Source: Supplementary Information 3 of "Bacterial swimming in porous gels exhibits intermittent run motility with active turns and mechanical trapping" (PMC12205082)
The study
The authors film single cells of the soil bacterium Pseudomonas putida KT2440, a rod about 2 µm long and 1 µm wide with a tuft of flagella at one end, in semisolid agar (0.25 % or 0.3 %). They track wild-type cells and two flagellar motor stator mutants (ΔmotAB, ΔmotCD) and compare the tracks with a mathematical model.

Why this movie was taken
It appears to be an example of the phase-contrast recordings used for single-cell tracking. Strain and agar concentration are not stated for this file. Single panel, greyscale, no fluorescent marker; flagella are not labelled. The red line is not explained but is presumably the tracked path of a cell. Such recordings were made at the edge of the spreading culture, 30 µm above the dish bottom, 20x objective, 20 frames per second. Printed clock 0.00 to 15.30 s; scale bar 10 µm.

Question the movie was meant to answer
How do the position, speed and direction of a single bacterium change over time in the agar?

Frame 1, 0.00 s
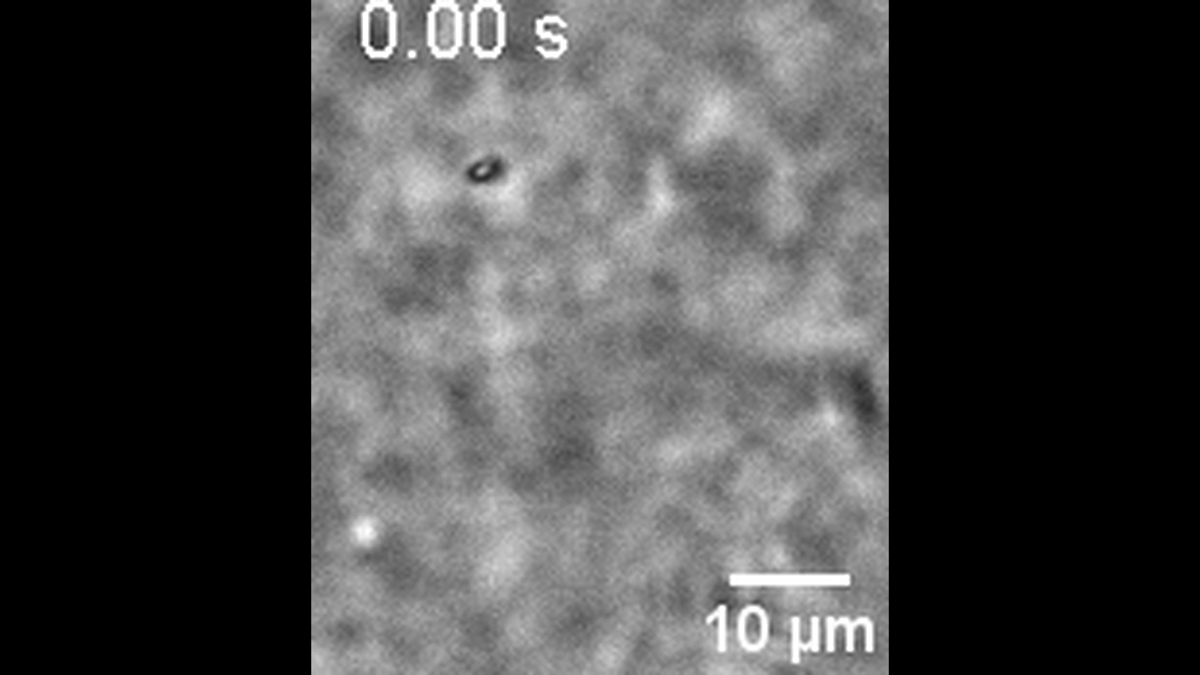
A single *Pseudomonas putida* cell is in focus within a mesh of agar fibres and water-filled pores, and the experiment asks how that mesh shapes its swimming. The cell is a rod with a tuft of flagella at one pole, each turned by a rotary motor. The stator units MotAB and MotCD, probably driven by proton flow as in related pseudomonads, supply the torque. In liquid, this species is known to swim with the tuft pushing from behind, pulling from the front or wrapped around the body, and reversing motor rotation switches modes and often turns the cell back. In agar, cells of other species alternate between runs through open pores and stalls in tight ones, so reversal may be a way out of a dead end.

The body lies obliquely and appears about 3 µm long, slightly enlarged by its diffraction fringe. Its flagella are unresolved, so neither the leading pole nor the swimming mode can be read, and one frame cannot show whether it is running or trapped. The mottled surroundings probably reflect uneven gel density and out-of-focus material, without resolving individual pores. The dark elongated body and the bright spot farther away may be other cells at different depths. No track is drawn yet.

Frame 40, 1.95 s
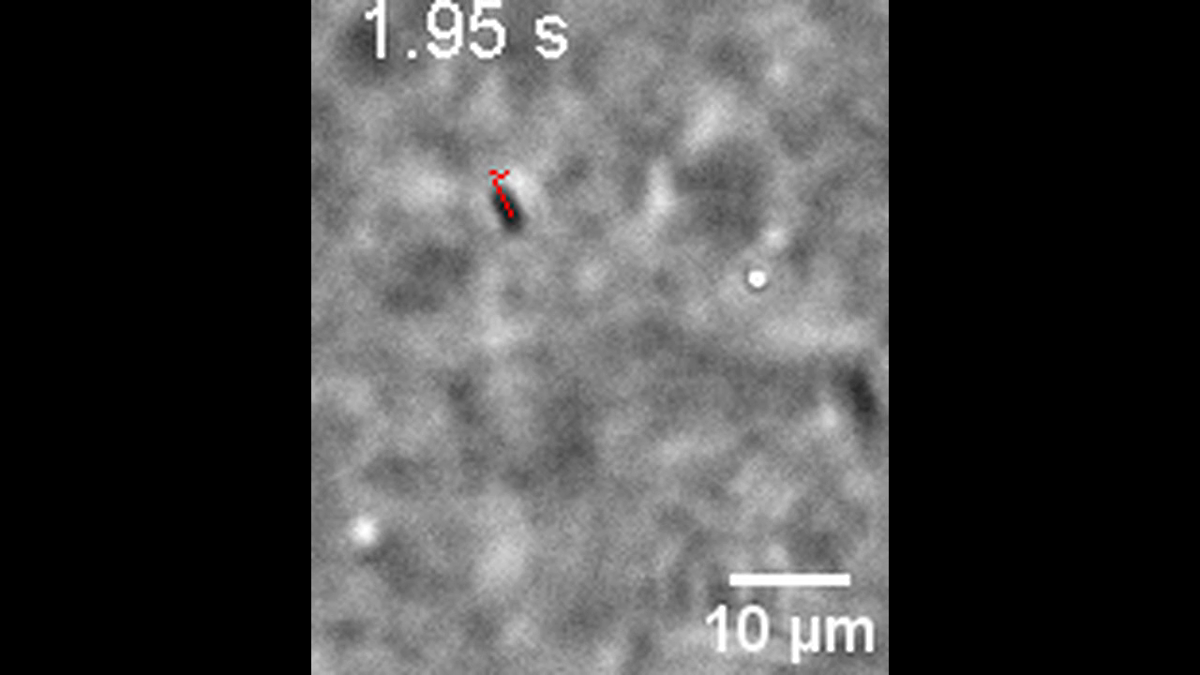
The cell has made a short run and then stalled, the hop-and-trap behaviour seen in other bacteria in gels. For the first 0.15 s its body only jogs within about half a micrometre, short and bright-centred as if tilted through depth. It then swings round by some 80-90° and moves about 3 µm by 0.25 s, more than 2 µm of it in a single 0.05 s step, so its speed reaches 30-45 µm/s. The line, if it is the cell's path, shows the sideways jog, a sharp turn and a nearly straight run along the new body axis. The jog may reflect a motor reversal or a deflection off the mesh, but the unresolved flagella leave both open. Some of the shift may be the tilted body laying itself flat.

From 0.30 to 1.95 s the cell neither advances nor rotates visibly. A free rod this small should drift and turn by Brownian motion, so the gel is probably gripping it; whether its motors still turn is unknown. Meanwhile, bright and ringed bodies come into view nearby from about 1.5 s, probably other cells swimming through the focal plane. The dark elongated body and the original bright spot stay put.

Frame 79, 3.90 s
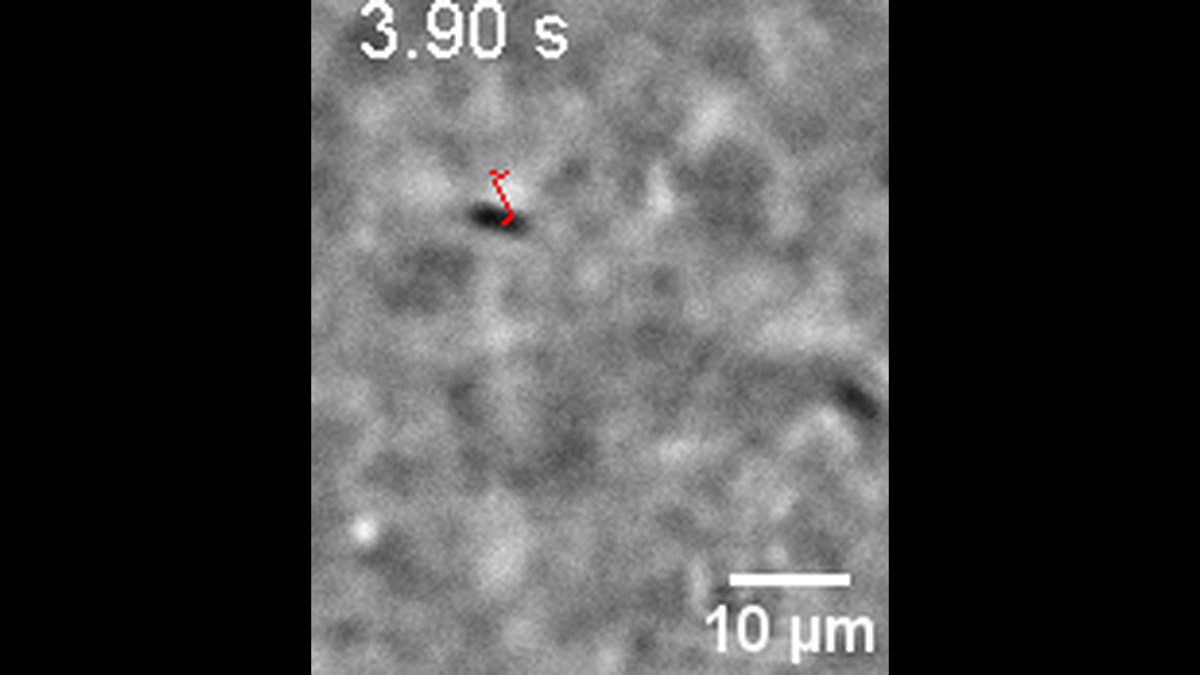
The trapped cell reorients without escaping: after about 2.6 s held still, it swings some 45° between 2.95 and 3.40 s, about 35° of it in the first 0.1 s, then stops again. The pole that led the earlier run stays almost in place while the other sweeps round, so the body centre shifts only about 1 µm and the track gains a short hook. The gel therefore probably grips the leading end, with the rear free to swing once something gives way. The body also looks longer afterwards, so it probably levels out of a tilt.

A free rod this size would typically turn less than 10° by Brownian motion in 0.1 s, so the pivot was probably driven. Flagellar thrust, perhaps after a motor reversal, could do this and point the cell at a new opening. Recoil of strained gel after a sudden release is also possible, and the unresolved tuft cannot decide between them.

The elongated neighbour also turns, by roughly 30° and mainly between 2.60 and 2.90 s, without leaving its site, which supports its being a second, partly held cell. One of the passing bodies darts away between 2.35 and 2.70 s, which shows that it is a motile cell, while the other bright spot stays put.

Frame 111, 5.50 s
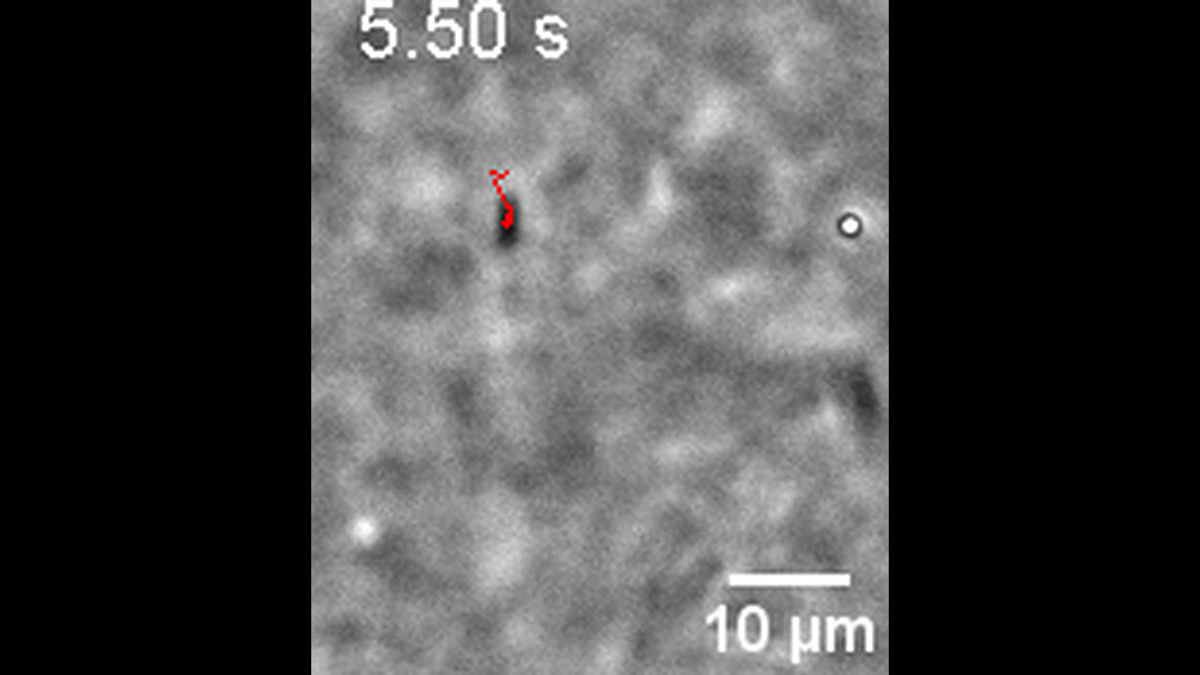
The trapped cell is still reorienting without escaping: it swings back and overshoots, turning about 65° in the opposite sense to its last pivot, nearly 60° of it between 4.10 and 4.20 s. By 4.40 s it has slid about 1.5 µm along its new axis, and it then holds that heading for about a second. Its body looks shorter midway, perhaps because it tilts through depth, and the shifts add a small kink to the track.

A free rod this size would typically turn less than 10° by Brownian motion in 0.1 s, so flagellar torque seems more likely, perhaps after a motor reversal. Recoil of strained gel fibres is also possible. The rear pole does the swinging, but then the formerly leading pole slides forward too, so the firm grip on the leading end suggested earlier was at best temporary.

The elongated neighbour also turns in place, by roughly 30° and more gradually, while the surrounding gel texture stays put, arguing against bulk flow. From 4.95 s a bright, ringed body comes into focus near it, shifts about 3 µm and then stays, probably another cell arriving from a different depth.

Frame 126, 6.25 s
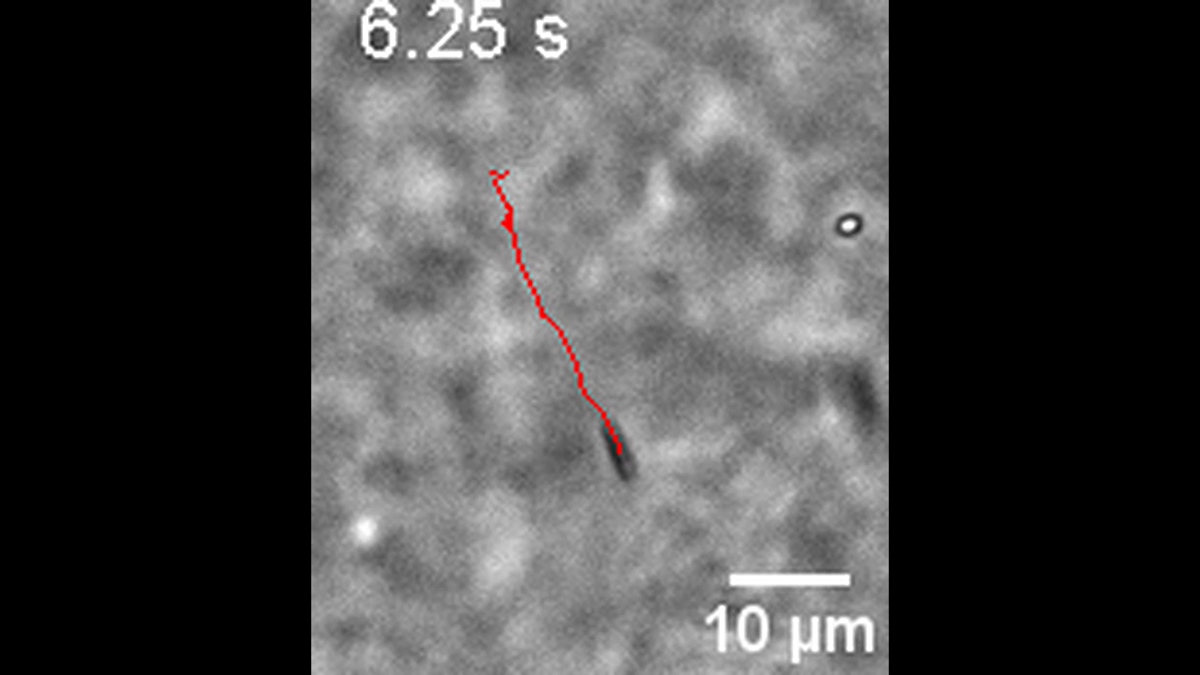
The trapped cell has escaped and made a long run through connected pores, covering about 21 µm within 0.5 s before stalling again. Its net speed of about 40 µm/s shows that the flagellar motors deliver strong thrust. Neighbouring bodies stay at their sites, which argues against flow. The run is uneven, averaging about 65 µm/s up to 5.60 s, 25 µm/s up to 5.75 s with a near-halt at 5.65-5.70 s, and then 50-60 µm/s up to 5.95 s. The slow stretch coincides with a sideways bend in the track and a brief turn of the body, probably where gel deflected it.

The same pole leads as in the first run, and the general heading is similar. The cell therefore did not back out: its earlier turns probably aligned it with a passable opening. Any motor reversal while trapped left no lasting change of leading pole, though the swimming mode remains unresolved.

From 6.00 to 6.25 s the cell holds still, probably caught in another tight pore, though a motor pause could look the same.

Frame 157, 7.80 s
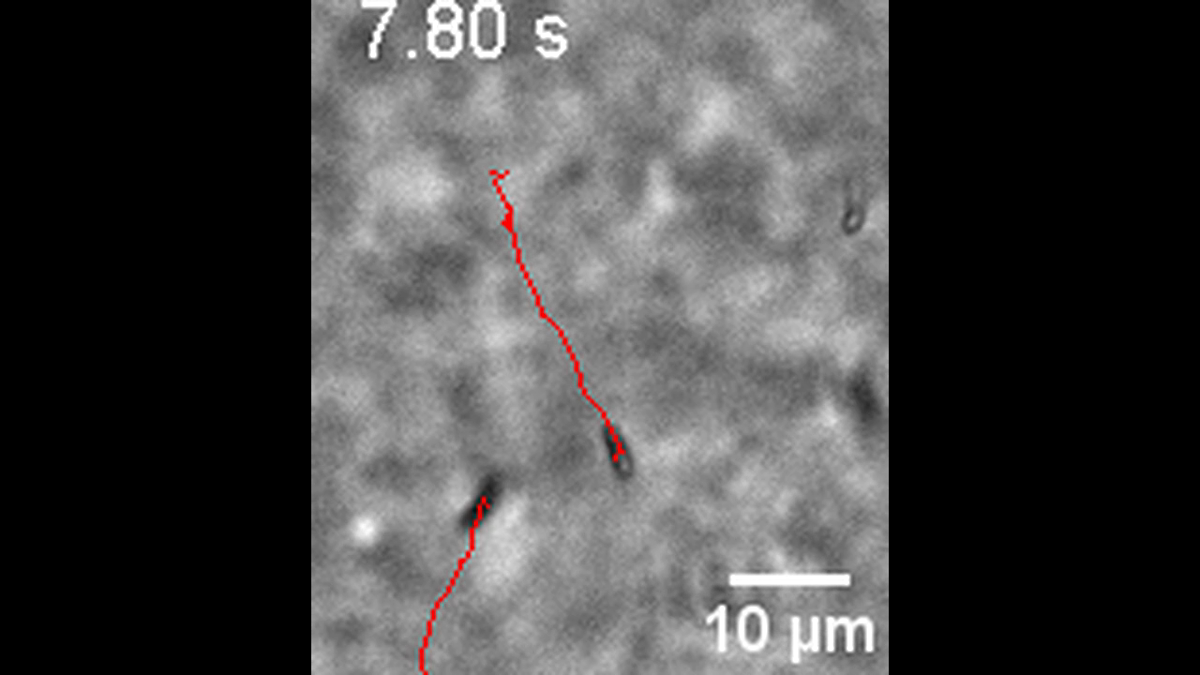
A second cell now swims into the scene, and it crosses the gel more slowly and haltingly than the first cell's long run. It enters by 6.75 s with its body along its path and covers about 4.4 µm between 7.00 and 7.20 s, near 22 µm/s. It then barely advances for 0.2 s while its front bends aside and back, goes on at about 17 µm/s until 7.70 s, and stops there as its track ends in a small hook, probably because the mesh is catching it. Tighter pores could explain the lower speed, as could wrapped-mode swimming, slower than pushing or pulling in liquid (PMC5711944), but the tuft is unresolved. Its length, about 6 µm, and slight curve may mean it is near division.

The first cell stays trapped but loosely: from 6.55 s it rocks repeatedly by about 20° and tips through depth, most clearly at 6.70 and 6.90 s, shifting under 1 µm. Some swings take a single 0.05 s step, faster than free Brownian rotation of such a rod, so weak flagellar torque is likelier, though tilting and gel elasticity may contribute.

The ringed body switches between a bright round and a darker elongated form, probably a rod tipping between end-on and oblique while held near its site, which supports its being a cell.

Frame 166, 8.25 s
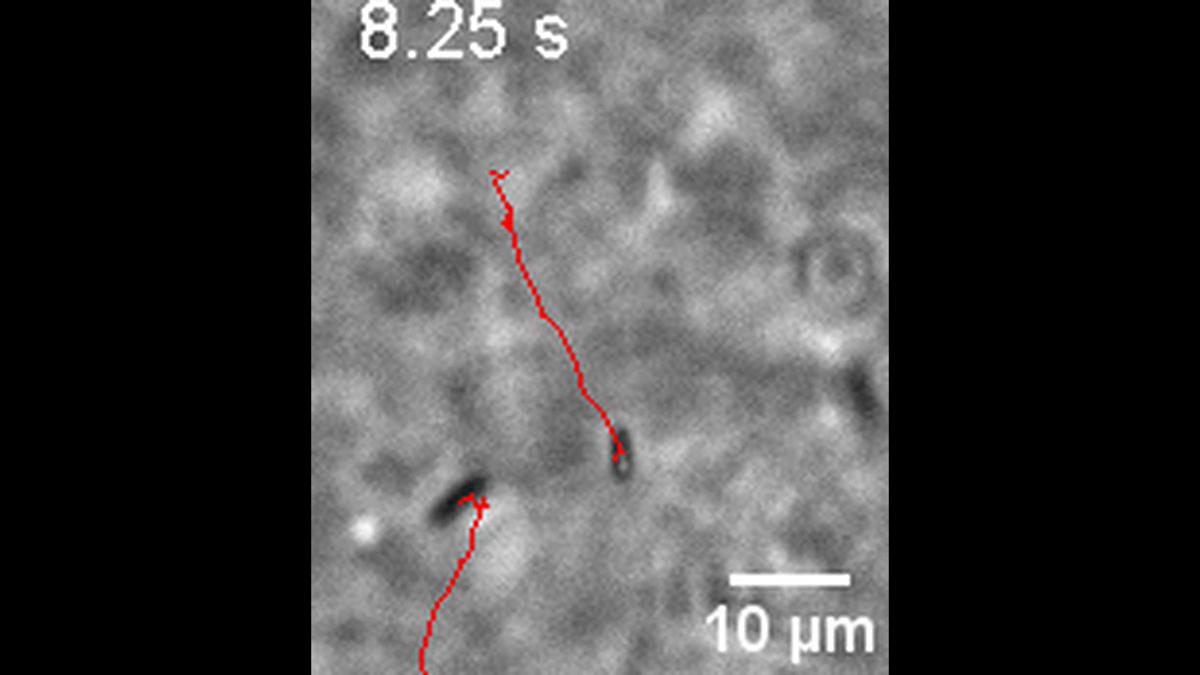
The second cell is caught, and now seems to begin backing out. It first wobbles by 10-15° with little displacement. Between 8.10 and 8.20 s its rear pole swings outward by some 20° while its leading pole hardly moves, so the mesh probably holds the front. In the last 0.05 s the whole body slides about 1 µm rear pole first, off its entry path. A motor reversal would explain this, unlike the first cell's forward escape, but elastic recoil of the gel could also give so short a step.

The ringed body breaks free, strengthening the case that it is a motile cell. It shifts about 3 µm, appears end-on by 8.00 s, then moves the opposite way at roughly 30 µm/s while its diffraction rings spread, so it is also leaving the focal plane.

The first cell stays trapped and keeps rocking by 10-15°, sometimes within 0.05 s. That is quicker than free Brownian rotation, so its motors may still be pushing it against the gel.

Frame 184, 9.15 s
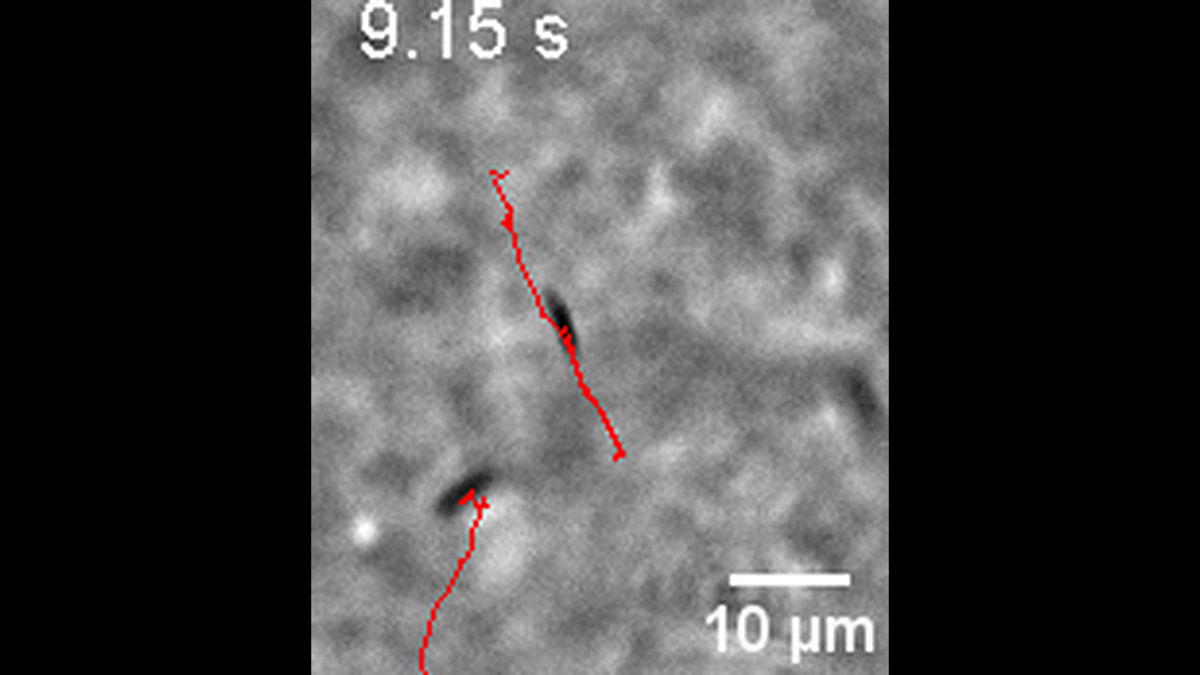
The first cell escapes its dead end by backing out, which makes a flagellar motor reversal the likeliest mechanism. After almost 3 s of trapping, its body tilts briefly, realigns with its entry path by 8.85 s, then travels about 12 µm by 9.15 s with its former rear pole leading. It is not seen turning end for end, and the pole with the bright tip stays at the dead-end side until departure. The cell retraces its outward path closely, to within about 0.5 µm for most of the way, so the same passable pores probably guide both directions; only by 9.15 s has it strayed about 1 µm aside.

Its return speed, about 40 µm/s, matches the net speed of the outward run. In liquid, pushing and pulling are similarly fast and wrapped swimming slower (PMC5711944), so a push-pull switch is plausible, though the tuft is unresolved.

The second cell's apparent retreat did not continue: it only rocks by 10-15° and shifts under 1 µm, so elastic recoil remains possible. The ringed body's pattern fades by about 8.70 s, consistent with that cell leaving the focal plane.

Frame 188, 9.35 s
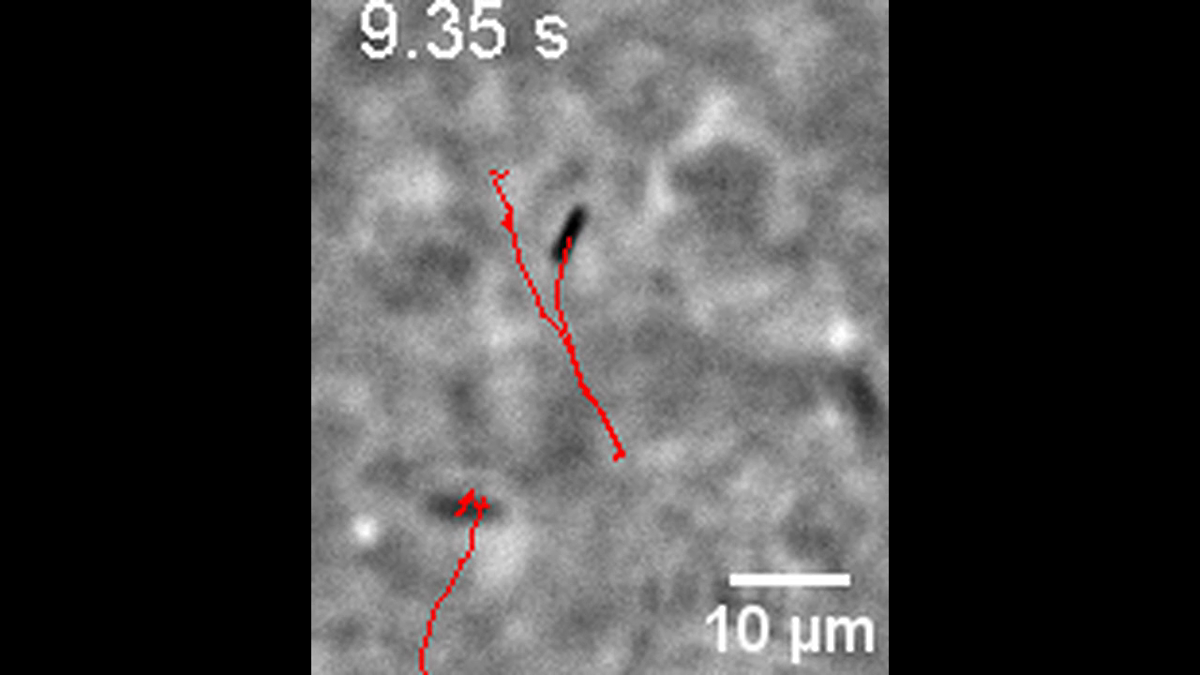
The first cell leaves its outward path instead of swimming all the way back, so backing out has brought it into another part of the gel. Between 9.15 and 9.35 s it covers about 7.5 µm, still near 40 µm/s, with its former rear pole leading, as its body and path curve smoothly by some 45-50°. The branch lies at the outward run's sideways bend. Several pores probably meet here, and a slight difference in heading or contact with the mesh could send the cell into another one. A reversal could thus redirect a cell without it turning end for end.

The second cell stays caught but swings by about 45° after 9.20 s, nearly all of it between 9.25 and 9.35 s, while its centre shifts only 1-2 µm. Free Brownian rotation would turn so long a rod only about 5° in this time, so flagellar torque or gel recoil is likelier. Its fading contrast suggests that it also tilts or changes depth.

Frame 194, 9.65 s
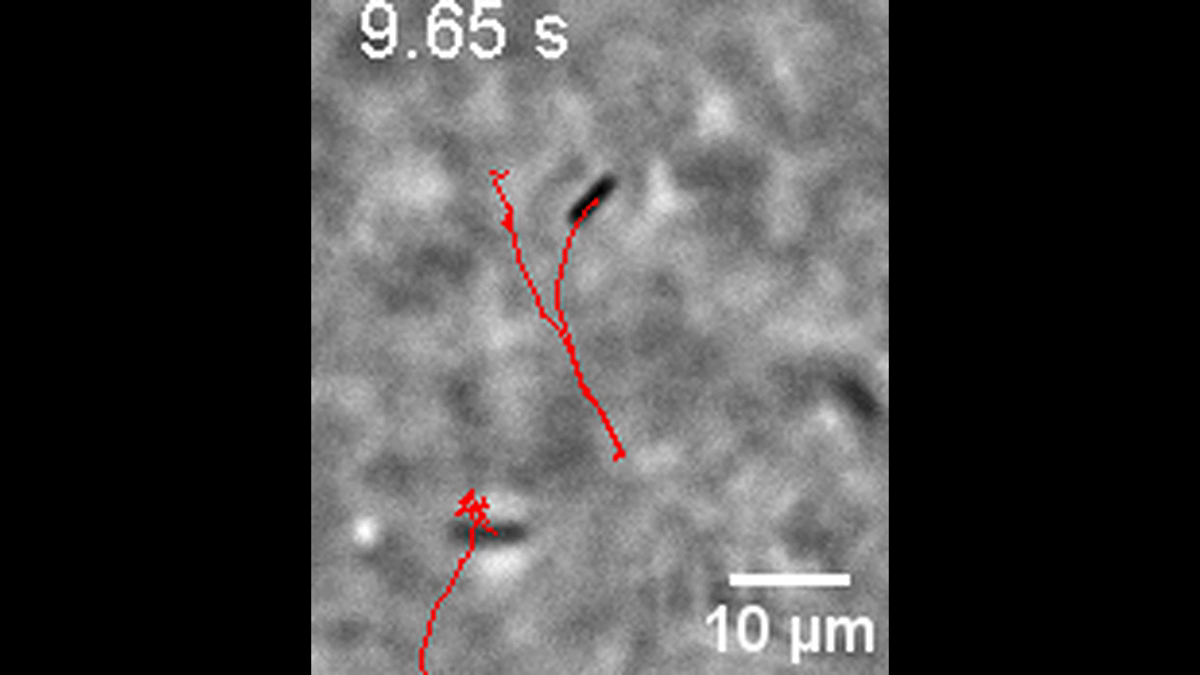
The first cell swims into a new trap, so the branch it entered after backing out gives only a short run. It covers about 3.7 µm by 9.55 s, slowing to 10-30 µm/s while path and body bend another 20° the same way. It then stays put through 9.65 s with the former rear pole still in front. The even bend suggests a body guided along a curved pore wall, although its rotating flagella could also curve the path. A motor pause remains possible, but a narrowing pore is likelier.

The second cell is held but clearly active. It shifts about 2.4 µm by 9.45 s, returns by 9.55 s, then moves about 3 µm the same way by 9.65 s. Brownian motion would give only a few tenths of a micrometre per 0.1 s. The repeated position and halo suggest a caught body swung around by its turning flagella, though rapid motor reversals fit too. Its earlier rocking and brief "retreat" may have been similar movements.

